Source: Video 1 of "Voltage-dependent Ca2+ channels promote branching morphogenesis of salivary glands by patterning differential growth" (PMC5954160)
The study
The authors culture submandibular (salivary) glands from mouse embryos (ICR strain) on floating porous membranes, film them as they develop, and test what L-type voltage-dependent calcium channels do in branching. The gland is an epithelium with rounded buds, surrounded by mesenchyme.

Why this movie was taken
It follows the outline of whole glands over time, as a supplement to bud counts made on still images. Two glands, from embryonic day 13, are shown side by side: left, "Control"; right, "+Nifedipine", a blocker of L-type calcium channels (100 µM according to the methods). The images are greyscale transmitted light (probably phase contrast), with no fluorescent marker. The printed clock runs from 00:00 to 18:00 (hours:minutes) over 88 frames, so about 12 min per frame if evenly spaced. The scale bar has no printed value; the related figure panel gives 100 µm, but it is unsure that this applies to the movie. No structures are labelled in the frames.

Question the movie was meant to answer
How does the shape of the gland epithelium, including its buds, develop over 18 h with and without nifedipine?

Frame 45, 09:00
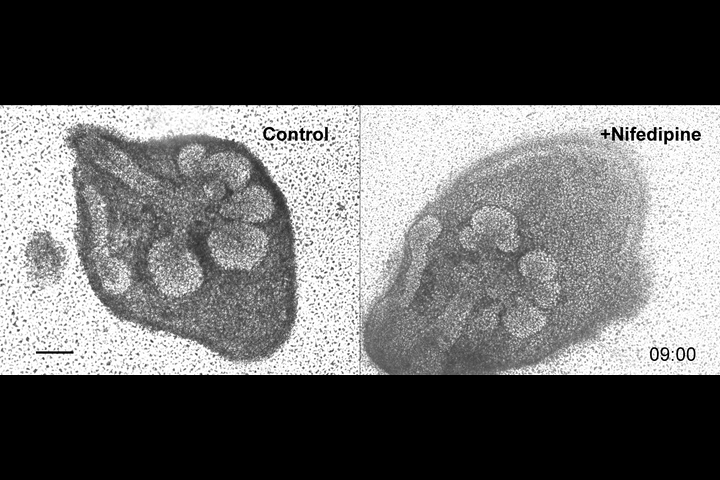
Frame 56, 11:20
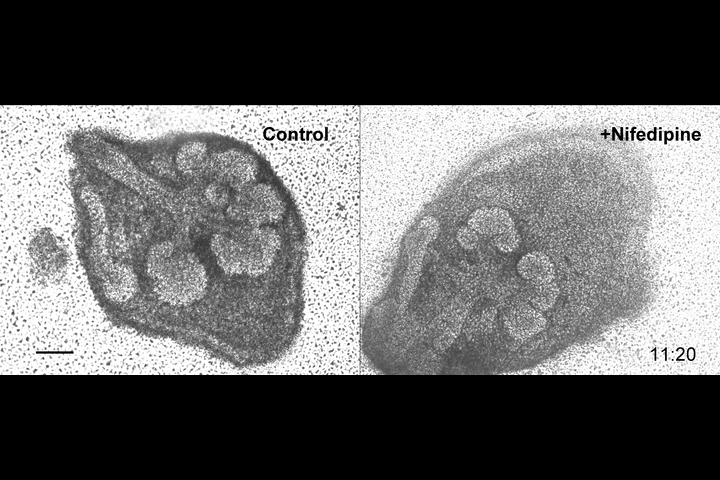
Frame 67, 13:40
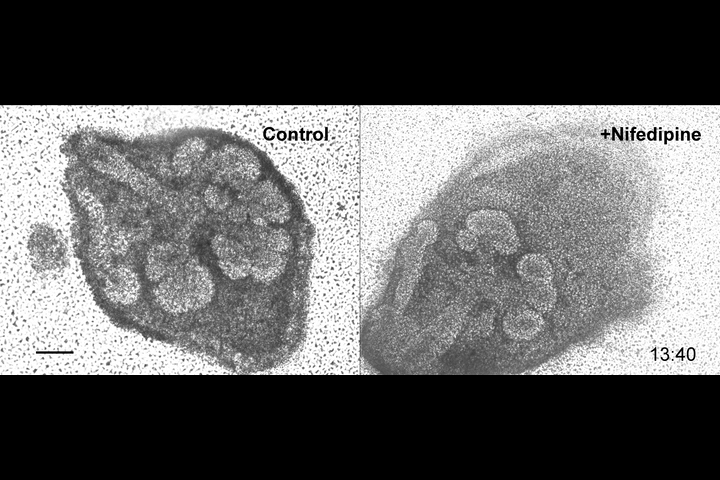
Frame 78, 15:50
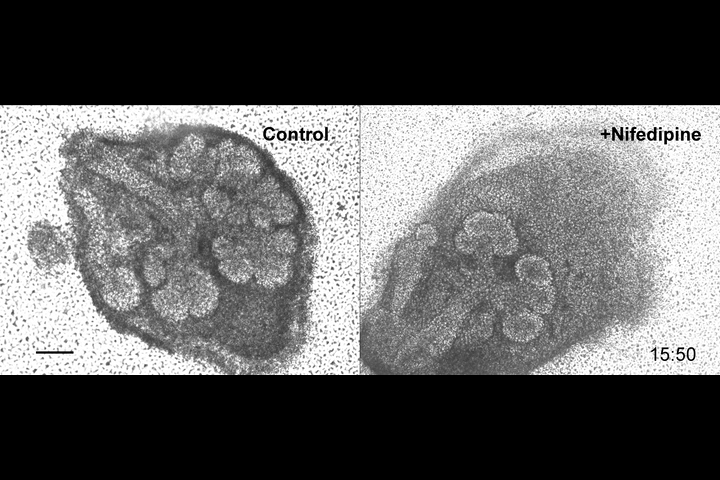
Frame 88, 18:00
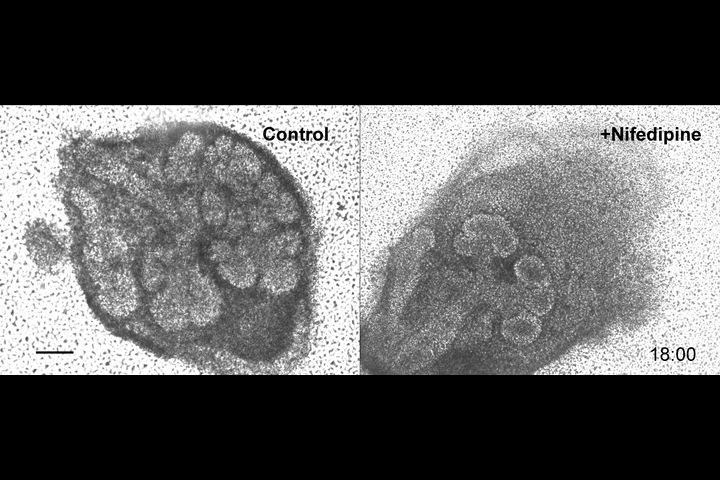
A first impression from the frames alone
The roundest treated lobes develop a pale ring around a darkening core. Seen: from about 11:20 the upper crescent lobe gains a pale rim, and by 15:50–18:00 it and the lowest bud look like rings with centres as dark as the mesenchyme. The arched bud forms only a partial rim. Control buds stay pale across most of their width. Established: end buds have an outer columnar layer around less ordered inner cells. Inference: inner cells may be dying, thinning or forming a lumen early, or the outer layer may be becoming more ordered. The onset follows the growth plateau, so it could be a result of arrest. Focus change is a serious alternative.

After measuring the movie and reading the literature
Buds stalled by nifedipine turn dark inside
In one mouse salivary gland stalled by the calcium-channel blocker nifedipine, the centres of most bud lobes (5 of 8 measured) darkened over the second half of an 18-hour film until a thin pale shell remained, while no well-traced bud of the one untreated gland did so; whether this is cell damage or an optical effect is untested.

No test available here can decide the cause: there is no z-stack, section, death marker or second gland. What follows is secure only as a description of one treated and one control gland.

Embryonic salivary buds look pale against the darker mesenchyme. In the control gland they remain pale inside as they grow and split. Under nifedipine most lobes do not: by the last frames 5 of 8 measured lobes have a pale shell around a darker core, against 0 of 10 well-traced control buds. The five lobes belong to three epithelial units. Three treated lobes lack a secure ring: a noisy one, a small dim bud and the sublingual tip. The first reader described the two clearest lobes and the partial arch correctly.

The change is gradual. In the upper crescent lobe the core falls from 154 to 105 grey levels and the rim from 159 to 138; in the lowest bud the core falls from 145 to 108 and the rim from 154 to 142. The ring index begins to rise near frame 38 and passes the control range at frames 50-56, so 11:20 is when it becomes obvious. The radii of these two buds scarcely change, so darkening occurs in buds that are not enlarging. The arched bud's pale band thins over the same period.

A change of display alone is not enough, since matching an earlier image to the late histogram leaves the index near 0.3, and simple blur lowers it. Yet the whole treated panel darkens late, including rims and ducts, and the explant spreads by about a third. Membrane speckle stays stable, but it tests the membrane plane rather than bud height. Edge sharpness rose in one tracked lobe and fell early in the other.

The source figures pull both ways. A 48 h nifedipine gland shows a dark crescent at the bud site, which suits progressive damage. But isolated control rudiments at 12 h have dark centres and pale shells, and nifedipine rudiments do not. A dark core can therefore arise from thickness or normal layering without the drug. I now rate inner-cell change and an optical or thickness effect as equally likely, about 40% each, with normal zoning and a lumen behind.

The paper traces only outlines of this movie (Fig. 1H) and its main text does not discuss the interior or cell death; supplementary figures were unavailable. The nearest opened paper reports caspase-3 in growth-blocked salivary buds under another drug, whereas melatonin halts branching without added death. What is left as new is the live time course alone. Caspase-3 sections and a z-stack would settle it.

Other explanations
1. Optical path, thickness or height change (bud rounding up, sinking, or overlain by tissue), about 40%. For: lobes change together; treated footprint grows 48176 to 64569 px; control rudiments in Fig. 1I at 12 h show dark centres and pale shells, so this look occurs in untreated buds; upper-lobe edge sharpness falls 0.57 to 0.43, early, then steadies; treated mesenchyme fine texture falls 30.4 to 21.2. Against: lowest-bud sharpness rises 0.36 to 0.42, membrane speckle is stable 27.7 to 31.8, and simple blur gives the opposite sign. Membrane speckle tests the membrane plane, not bud height, and Gaussian blur is not true transmitted-light defocus, so this is not excluded.
2. Persistence or sharpening of normal outer/inner zoning, about 15%. For: control index 0.34-0.38 at the start; outer layers differ in pERK and CaV1.1. Against: control index falls with time, and tracked treated cores lose 37-49 grey levels.
3. Early lumen, about 5%. For: ring geometry; solid buds become polarised monolayers in this gland. Against: no swelling or cavity outline; weak test, since a lumen could look light or dark here.
Rejected as sole cause: display scaling or global darkening. It contributes: rims fall too, the treated sublingual duct falls 156 to 135 (frames 36-86) and the main duct 137 to 125 (frames 47-86).

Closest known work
Nearest: PMC7814035 (opened passages): Aurora B inhibition of E13.5 salivary explants stunts growth in 24 h with cleaved caspase-3 and senescence in bud cells. Same: arrested, proliferation-blocked buds. Differs: different drug, fixed sections; no live ring or core-specific time course in the passages read. Left as new: only the time course of core darkening with a pale rim under nifedipine, in one gland, cause unknown.
PMC5954160 (source, opened): same movie; failed clefting, fewer mitoses; bud interior not described.
PMC4398443 (opened passages): melatonin inhibits branching without a change in TUNEL, so arrest need not mean death.
PMC2801489 (opened passages): solid buds become polarised monolayers; relevant to lumen/ordering.
PMC3840017 (opened passages): nifedipine doubles branching in mouse lung rudiments, and cites earlier hypoplasia; no core darkening in the passages read.

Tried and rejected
- Display/exposure as sole cause: rejected by histogram matching; a contribution is accepted.
- Gaussian defocus: removes or reverses the ring; true transmitted-light defocus untested.
- Noise: 31-32 +/- 5 grey levels in the two clearest lobes. Smallest lobes are too noisy (arch left 12 +/- 10).
- Bud size: ten usable control buds of 12-21 px radius have no ring at frame 86.
- One control bud (top right) is excluded for a bad contour (index -50 at frame 76, -0.62 at frame 86).
- Fine texture loss in cores is not used, because texture tracks grey and also falls in mesenchyme.
- My first draft claimed sharpness simply held and only cited the main duct; both are corrected here.
- Other movies cannot test it.

